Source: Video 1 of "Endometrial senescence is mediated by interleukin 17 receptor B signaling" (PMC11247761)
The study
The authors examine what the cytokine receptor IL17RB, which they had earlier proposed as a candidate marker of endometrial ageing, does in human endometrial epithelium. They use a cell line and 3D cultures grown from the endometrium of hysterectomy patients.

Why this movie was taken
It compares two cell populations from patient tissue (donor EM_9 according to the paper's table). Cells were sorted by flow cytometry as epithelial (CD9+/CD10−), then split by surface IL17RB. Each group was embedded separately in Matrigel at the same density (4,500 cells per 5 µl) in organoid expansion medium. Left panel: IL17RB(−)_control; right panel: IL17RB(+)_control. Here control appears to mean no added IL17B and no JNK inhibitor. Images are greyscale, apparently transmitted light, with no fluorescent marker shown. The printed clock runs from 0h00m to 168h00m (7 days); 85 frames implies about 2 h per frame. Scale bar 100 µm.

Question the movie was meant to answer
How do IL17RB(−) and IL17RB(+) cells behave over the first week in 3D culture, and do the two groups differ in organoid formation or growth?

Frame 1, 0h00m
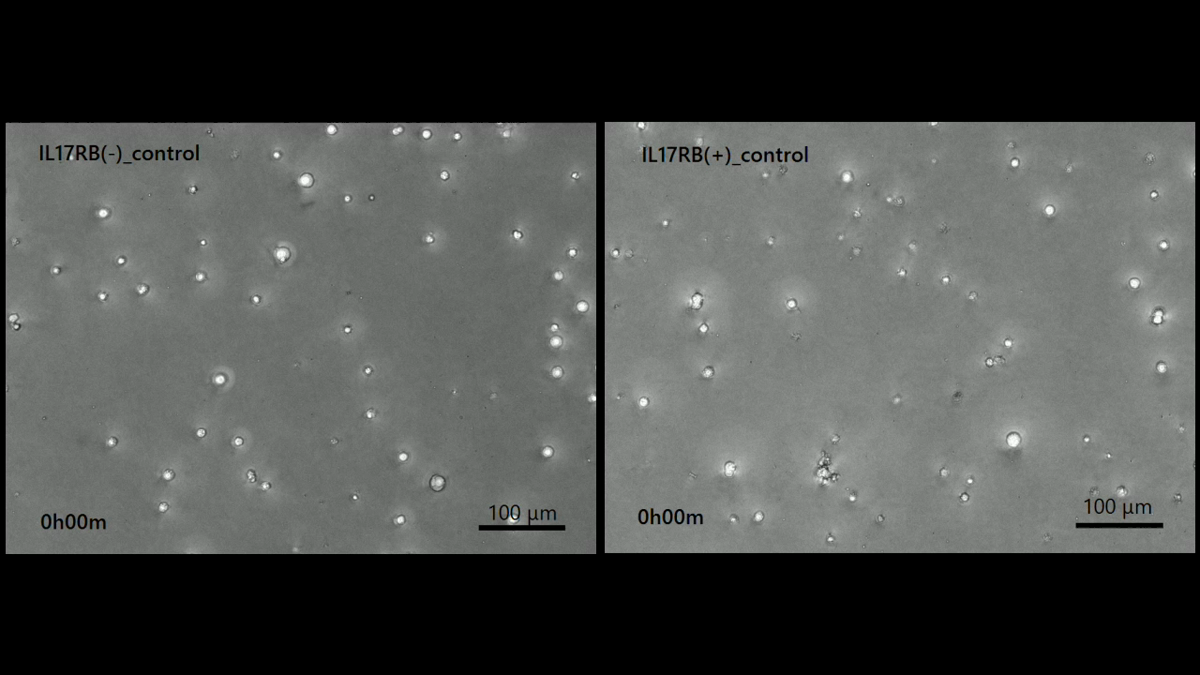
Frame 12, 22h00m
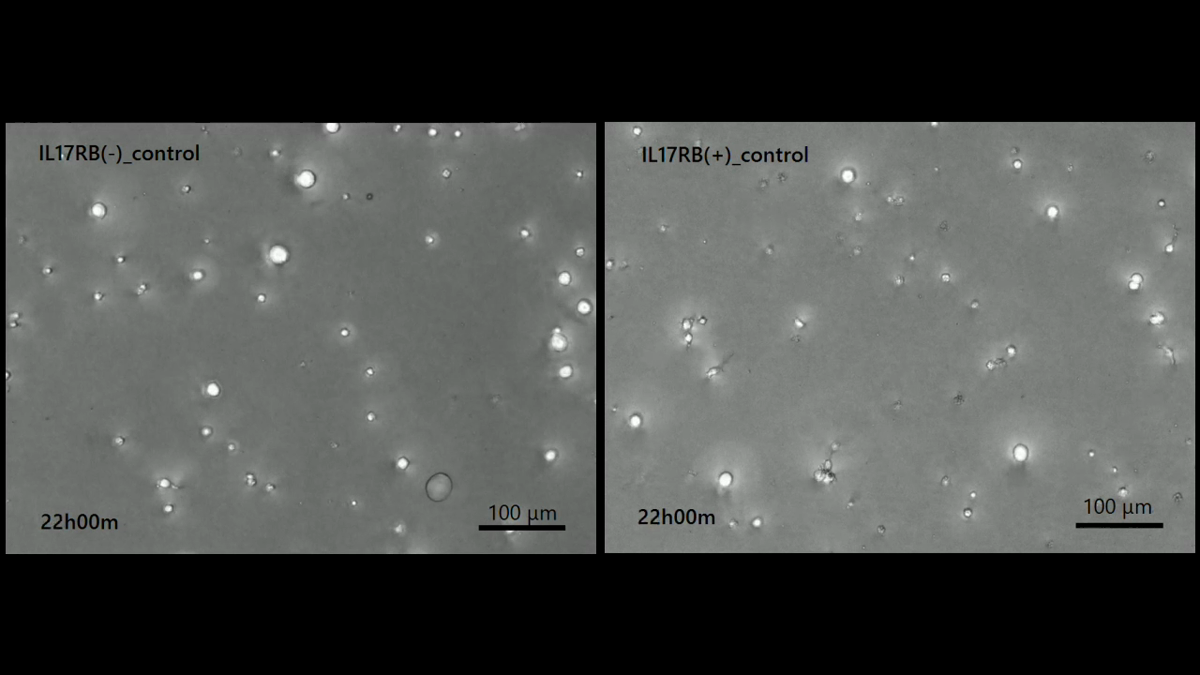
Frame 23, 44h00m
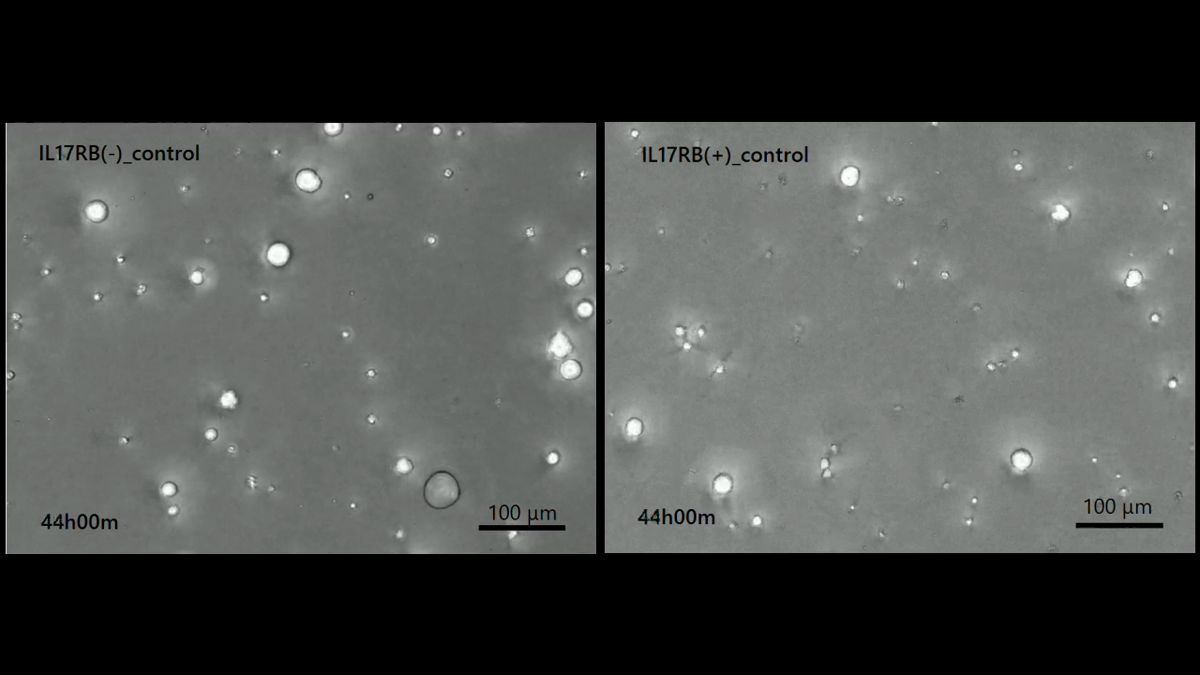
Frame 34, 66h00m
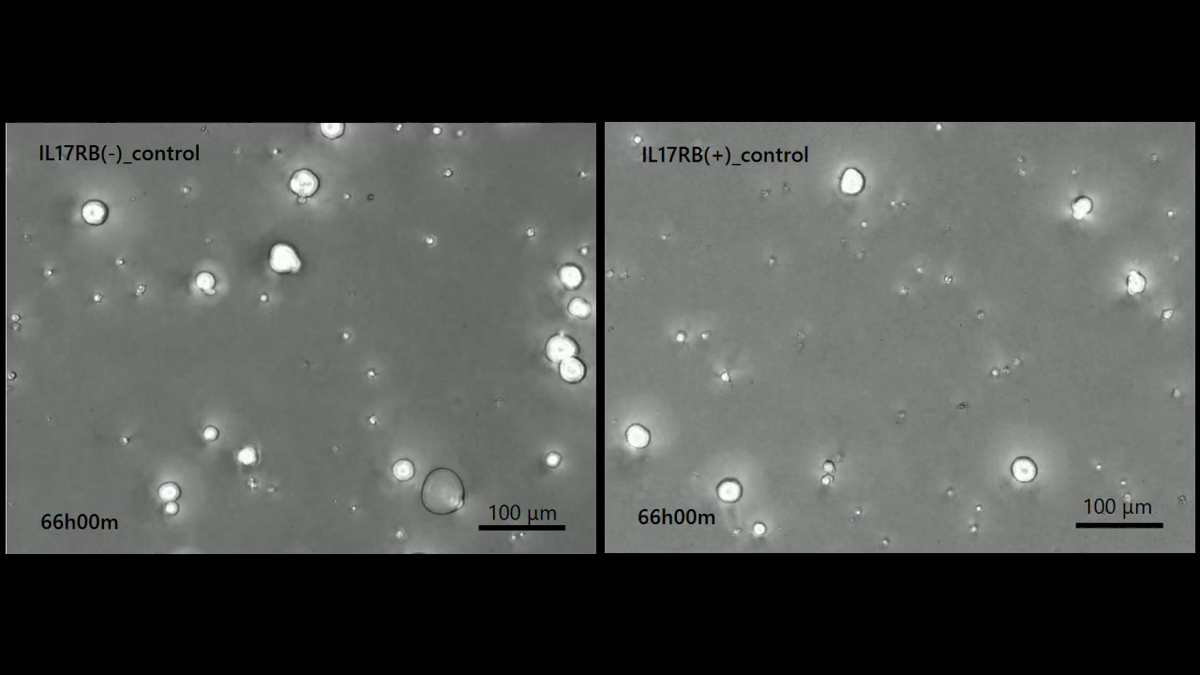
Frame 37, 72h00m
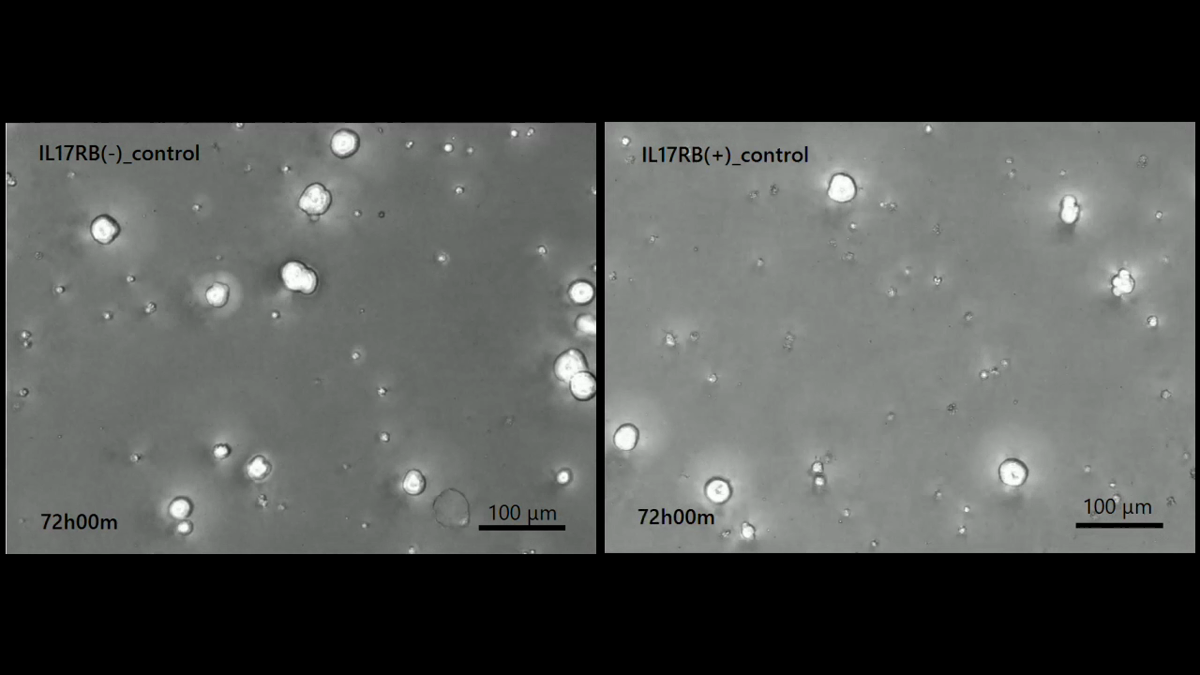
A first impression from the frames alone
Which cells will grow already looks set by cell size and brightness at 0 h. Seen: in this region the five larger, brighter bodies at 0 h all become colonies: the later cavity-bearing one, the largest colony, the smooth neighbour, the travelling cluster and the top one. The six or so smaller bodies never enlarge, although most stay recognisable for days and several for all seven. The notes placed the fate split by 72 h; here it can be read at seeding. Inference: growth may depend on viability, cell size, cell-cycle stage or starting as a doublet, rather than on a later response to the matrix. If the sorted groups differ in their fraction of large bright cells, that alone could produce the apparent IL17RB difference. Only one region was examined and selection is possible.

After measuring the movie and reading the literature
Bigger, brighter starting cells become endometrial organoids
In movies of sorted human endometrial cells, the larger, brighter bodies at the first frame are usually the ones that become organoids, but in these few fields size alone does not account for IL17RB-positive cells growing less often.

What could not be tested comes first. The movies carry no viability, nuclear or lineage signal, one focal plane, and one reported donor. They can show which bodies grow, not why.

The reader saw that, in one corner of the IL17RB(−) field, large bright bodies became colonies and small ones did not. That is right, except that the smallest grower (9.6 µm) and a non-growing doublet (9.5 µm) are practically tied.

It holds beyond that corner. Across eight distinct fields, four per group, I followed 334 bodies to 70 h, and 74 grew. Starting diameter separated them with AUC 0.90, and 0.83-0.96 in 8 of 8 fields. Shuffling outcomes within fields never passed 0.65. An automatic outcome gave 0.89, and re-measuring the control fields in their smaller copies agreed. Under 8 µm, 1 of 144 grew; over 14 µm, 16 of 19. The rule is not strict: 30 of 86 bodies in the top quarter failed, and prediction improved over the first day. Without visible clusters it weakened to 0.86, and vanished in one IL17RB(+) field with few growers.

An ordinary cause is likeliest: mixed input, with intact cells and some doublets among the large bodies, and damaged or non-clonogenic ones among the small. The published scatter gate is broad, encloses a small low-scatter cluster and shows no doublet gate. Propidium-iodide-positive cells were nevertheless removed. This is inference.

The reader also proposed that unequal starting size could alone create the IL17RB difference. Pooled counts disfavour this. IL17RB(+) had as many large bodies (50/134 versus 58/200 at 10 µm or more), yet 21 grew where the IL17RB(−) size curve predicts 40. The adjusted gap stayed positive when any one field was dropped. Against it, the untreated control pair by itself is inconclusive (1.14 ± 0.79; 0.35 ± 0.71 with automatic outcome; 8/11 versus 4/7 at 10-14 µm), and the SP600125 pair contributes heavily (6/13 versus 1/16). With four fields per group, the smallest attainable field-swap p is 1/16, which was reached.

Passages and figures inspected in the paper (Figs 5, 6, S1) contain no per-body or starting-size analysis. Size-dependent clonogenicity is a known theme; the nearest paper opened found the opposite sign in colorectal cancer cells. I regard this as a real quality-control finding and a new case of a known kind. Index-sorted singlets with viability dye, scatter and IL17RB intensity, from several donors, would decide the cause.

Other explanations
1. Doublets/clusters. For: several largest growers are paired or lobed; no doublet gate displayed. Against: many 10-14 µm growers look single; AUC 0.86 with visible clusters removed, but 0.47 in one field; some large IL17RB(+) doublets fail. About 0.35 as main cause (overlaps the best explanation).
2. Cell-cycle stage or a larger live progenitor state. For: growth is graded from 8 to 14 µm. Untestable here. About 0.2.
3. Focus/halo. For: single plane, saturation near 245 grey levels. Against: same direction in 8 of 8 fields; small bodies stay small and sharp for days. No z-stack, so apparent size only. About 0.1 as main cause.
4. Tracking, label or scale bias. Against: automatic outcome 0.89, ambiguous labels either way 0.89, copies at another scale agree. About 0.03.
5. Starting-size composition alone explains the IL17RB gap. Disfavoured by pooled counts (21 seen vs 40 expected); not excluded within the untreated pair alone. Differences at equal size in viability or stromal contamination remain open: dim bodies 24% in IL17RB(+) control vs 2% in IL17RB(−) control, elongated cells in some IL17RB(+) fields. The pooled gap persists among phase-bright bodies.

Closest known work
Nearest opened: PMC5746114. Colorectal cancer cells sorted by forward scatter: size predicts sphere and holoclone formation, but small cells form more. Same question; different tissue and opposite sign. Left as new here: the direction in primary human endometrial epithelium, followed body by body.
PMC7865010 (opened): sorted breast cells aggregate and many spheres are non-clonal; same doublet caveat, no size-fate link in passages read.
PMC13042198 (preprint, opened): ALDH-high endometrial epithelial cells form more organoids; same tissue, marker rather than size.
PMC7007656 (opened): fallopian epithelium, 4% sphere efficiency; no size-fate tracking seen.
PMC5801505 (opened): review of clonal heterogeneity in human epithelia.
PMC6937314 (not opened, abstract): 25% organoid-forming potential of single sorted Lgr5-high cells.
Barrandon and Green 1985 on keratinocyte size is recalled only; the id I tried was not available.

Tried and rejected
Strict fate split at 0 h: rejected (30 of 86 top-quarter bodies fail). Frame noise, pixel scale and hand labelling as the source of the size effect: rejected. Size composition alone as cause of the pooled IL17RB gap: disfavoured, unresolved in the control pair. One mislabelled IL17RB(+) control grower corrected (field AUC 0.81 to 0.94). Hand curation was not fully blind, since 0 h sizes were visible; the automatic outcome was run for that reason. Body tracking was not continued past the 70-72 h jump; later frames were viewed only, so late growth of small bodies is not excluded. Not possible from the movies: viability, ploidy, z-position, IL17RB level per cell, other donors.

